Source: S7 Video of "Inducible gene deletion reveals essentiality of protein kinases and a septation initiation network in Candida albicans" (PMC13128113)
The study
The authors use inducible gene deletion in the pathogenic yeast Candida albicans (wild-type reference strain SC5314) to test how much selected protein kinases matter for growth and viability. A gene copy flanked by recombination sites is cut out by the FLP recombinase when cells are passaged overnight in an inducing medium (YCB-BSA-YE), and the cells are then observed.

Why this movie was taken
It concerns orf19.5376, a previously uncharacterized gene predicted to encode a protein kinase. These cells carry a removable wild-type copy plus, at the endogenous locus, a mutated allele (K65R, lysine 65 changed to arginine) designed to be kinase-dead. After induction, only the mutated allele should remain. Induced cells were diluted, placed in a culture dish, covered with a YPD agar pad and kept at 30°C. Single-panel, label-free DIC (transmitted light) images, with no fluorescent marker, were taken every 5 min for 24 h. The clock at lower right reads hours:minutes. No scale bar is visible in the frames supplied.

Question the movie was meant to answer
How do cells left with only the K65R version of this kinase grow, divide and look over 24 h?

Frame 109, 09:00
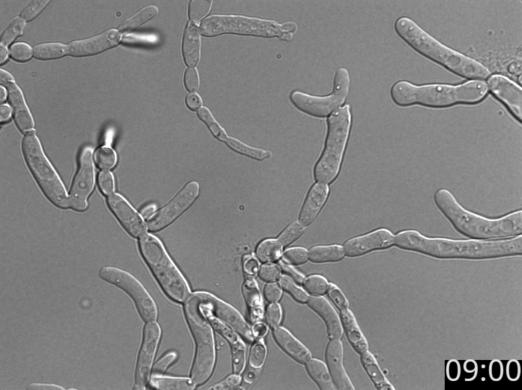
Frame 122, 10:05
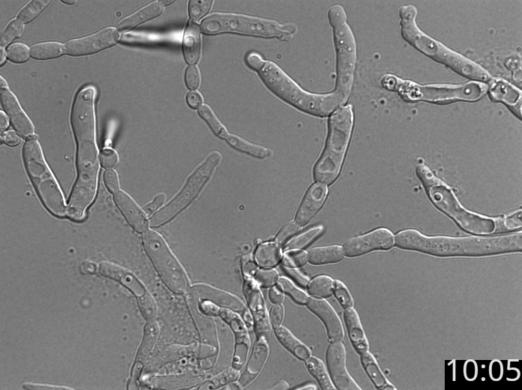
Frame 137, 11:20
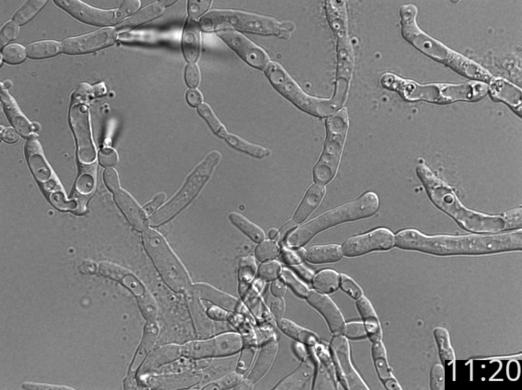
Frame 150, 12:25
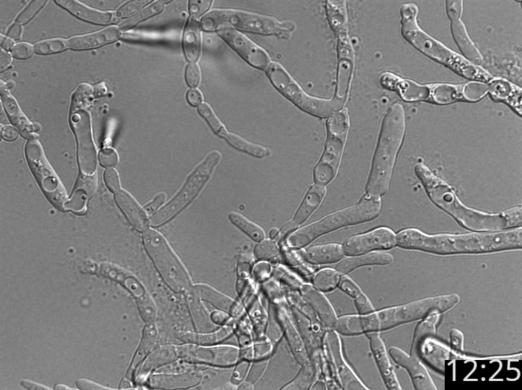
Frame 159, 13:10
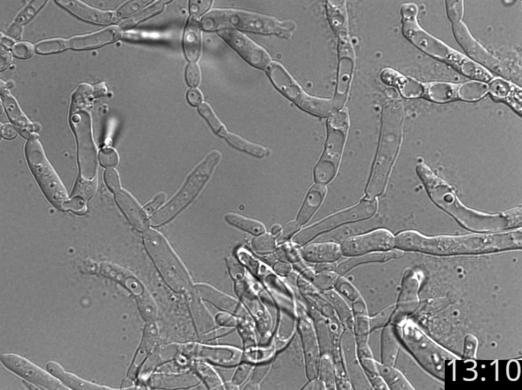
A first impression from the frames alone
Whole joined chains lose contrast together, as though they were one hydraulic compartment. The frames show many segments, sometimes back to the founder, paling within one or two frame intervals while nearby filaments keep their contrast. Constrictions remain visible at the junctions, so these look like separate cells. Septa normally isolate neighbouring yeast or pseudohyphal cells. My inference is that many necks are open or incompletely sealed, which would place this kinase upstream of septation as well as, or instead of, wall integrity.

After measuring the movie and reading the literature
Linked fungal cells deflate in the same step
In Candida cells left with only a kinase-dead Elm1-like kinase, groups of linked cells shrink or pale within the same five-minute frame while most nearby chains stay full, as expected if the walls that should separate them are open or weak.

What this movie cannot show comes first: it images no septa and no exchange between cells, and I found no movie in which cells with normal septa lyse. Open necks are therefore an inference.

What is seen is that Candida cells carrying only the kinase-dead K65R form of orf19.5376 often do not collapse one at a time. In three measured events, 13 of 19 sampled linked positions lose contrast most sharply in the event frame, against 1 of 20 control positions. Width shows the same. In the upper filament four cells narrow by 1.5 to 3.5 px into frame 102; in the upward branch three narrow by 2 to 3 px into frame 131. In the left founder chain edge amplitude roughly halves in every transect at frame 119, though only two cells narrow. Drift, repeats and refocusing do not explain this. Two other cited examples are overlapped or weak.

Some measurements go against a simple shared compartment. Two cells in the first event finish paling a frame later. Three linked positions in the third do not pale by disc contrast, and one control cell does. Around the second event an apparently unlinked filament bursts in the same frame, so coincidence is possible. The phrase "whole joined chains" is also too wide: a right-hand filament in the same cluster keeps its width, 16.5 px, while the upward branch collapses.

One further event stands alone. At frame 100 the tip of the upward branch ruptures, two of three cells narrow by 1.5 to 2 px, vacuoles stand out in all three, and the cells refill and regrow. It favours shared pressure, but it is a single case with small changes.

In S8, where the kinase is degraded, one chain pales together into frame 77, though it also moves. S3 gave no clear case. Control S5 had none, but its cells never lyse.

The best reading is pressure spread through absent or incomplete septa; septa that break when a neighbour bursts remain possible. The authors supply the structural evidence in sister strains: missing neck chitin, wrong nuclear numbers and lost neck septins. They already conclude that the kinase controls septins and cytokinesis, so that inference is not new. S7 Fig prints this movie without comment on the collapse. What I did not find in print is the same-frame deflation, its boundary and the one recovery. It is an ordinary consequence of a known septation defect, of moderate interest. Faster imaging with cytosolic GFP and single-cell laser puncture would test it.

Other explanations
1. Focus, illumination or drift artefact (0.03). Against: width steps, neighbours unchanged, drift <=0.4 px.
2. Complete septa, independent lysis within one 5 min frame (0.11). For: lysis is common after 7.5 h; E1 has tip blebs at two ends near frame 102; apparently unlinked filaments burst at frames 118 and 119 around E2. Against: 13/19 linked against 1/20 control positions; the founder and younger cells step together; the reversible event.
3. Septa present but weak, broken when a neighbour bursts (0.08). Not excluded by DIC. The authors' missing neck chitin favours absence.
4. Local osmotic or lytic release into the medium (0.03). For: one control cell near E3 pales in the same frame. Against: h1 and h2, equally close, do not.
5. Open and sealed junctions coexist: a refinement of the main reading, favoured by E3 (1 of 3 events).

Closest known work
Nearest opened: PMC13128113 (source, read in part): same gene, missing septa and lysis. Left as new: same-frame deflation of linked cells, its boundary at one junction, and one reversible event.
PMC13557712 (opened, passages): S. cerevisiae Elm1 and Gin4 organise septins and the actomyosin ring; no linked lysis in the passages read.
PMC6882867 (opened, passages): C. albicans phr1 deletion with Chs1 inhibited gives wide necks, multinucleate cells and death; clusters with at least one blue cell were counted as dead, so spread was not measured.
Abstracts only: PMC5995815 (C. albicans Cdc15 in cytokinesis); PMC10023807 and PMC5656841 (septal pores of filamentous fungi are plugged after wounding, limiting cytoplasmic loss: same principle, other structure and organisms).

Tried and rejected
Disc contrast fails where a bright bud or moving cell enters the disc (E2 founder 0.85, E3 founder 1.43), so I added edge transects. Transects spoiled by overlap or movement were not used as widths: E3 mid, centre founder and right side cell, E1 and E2 side branches, most of S3, S8 s2 and s3. The paling detector also finds defocus and moving filaments, so its counts (17 S7, 27 S3, 10 S8, 11 S6, 0 S5) are not event rates and do not compare strains. The 16:10-16:20 example was dropped. Four literature queries plus one on plugging and partial reads found no report of linked-cell deflation in C. albicans; this is a limited search. Tests not possible here: neck openness, order within 5 min, spread in lysing cells with normal septa.

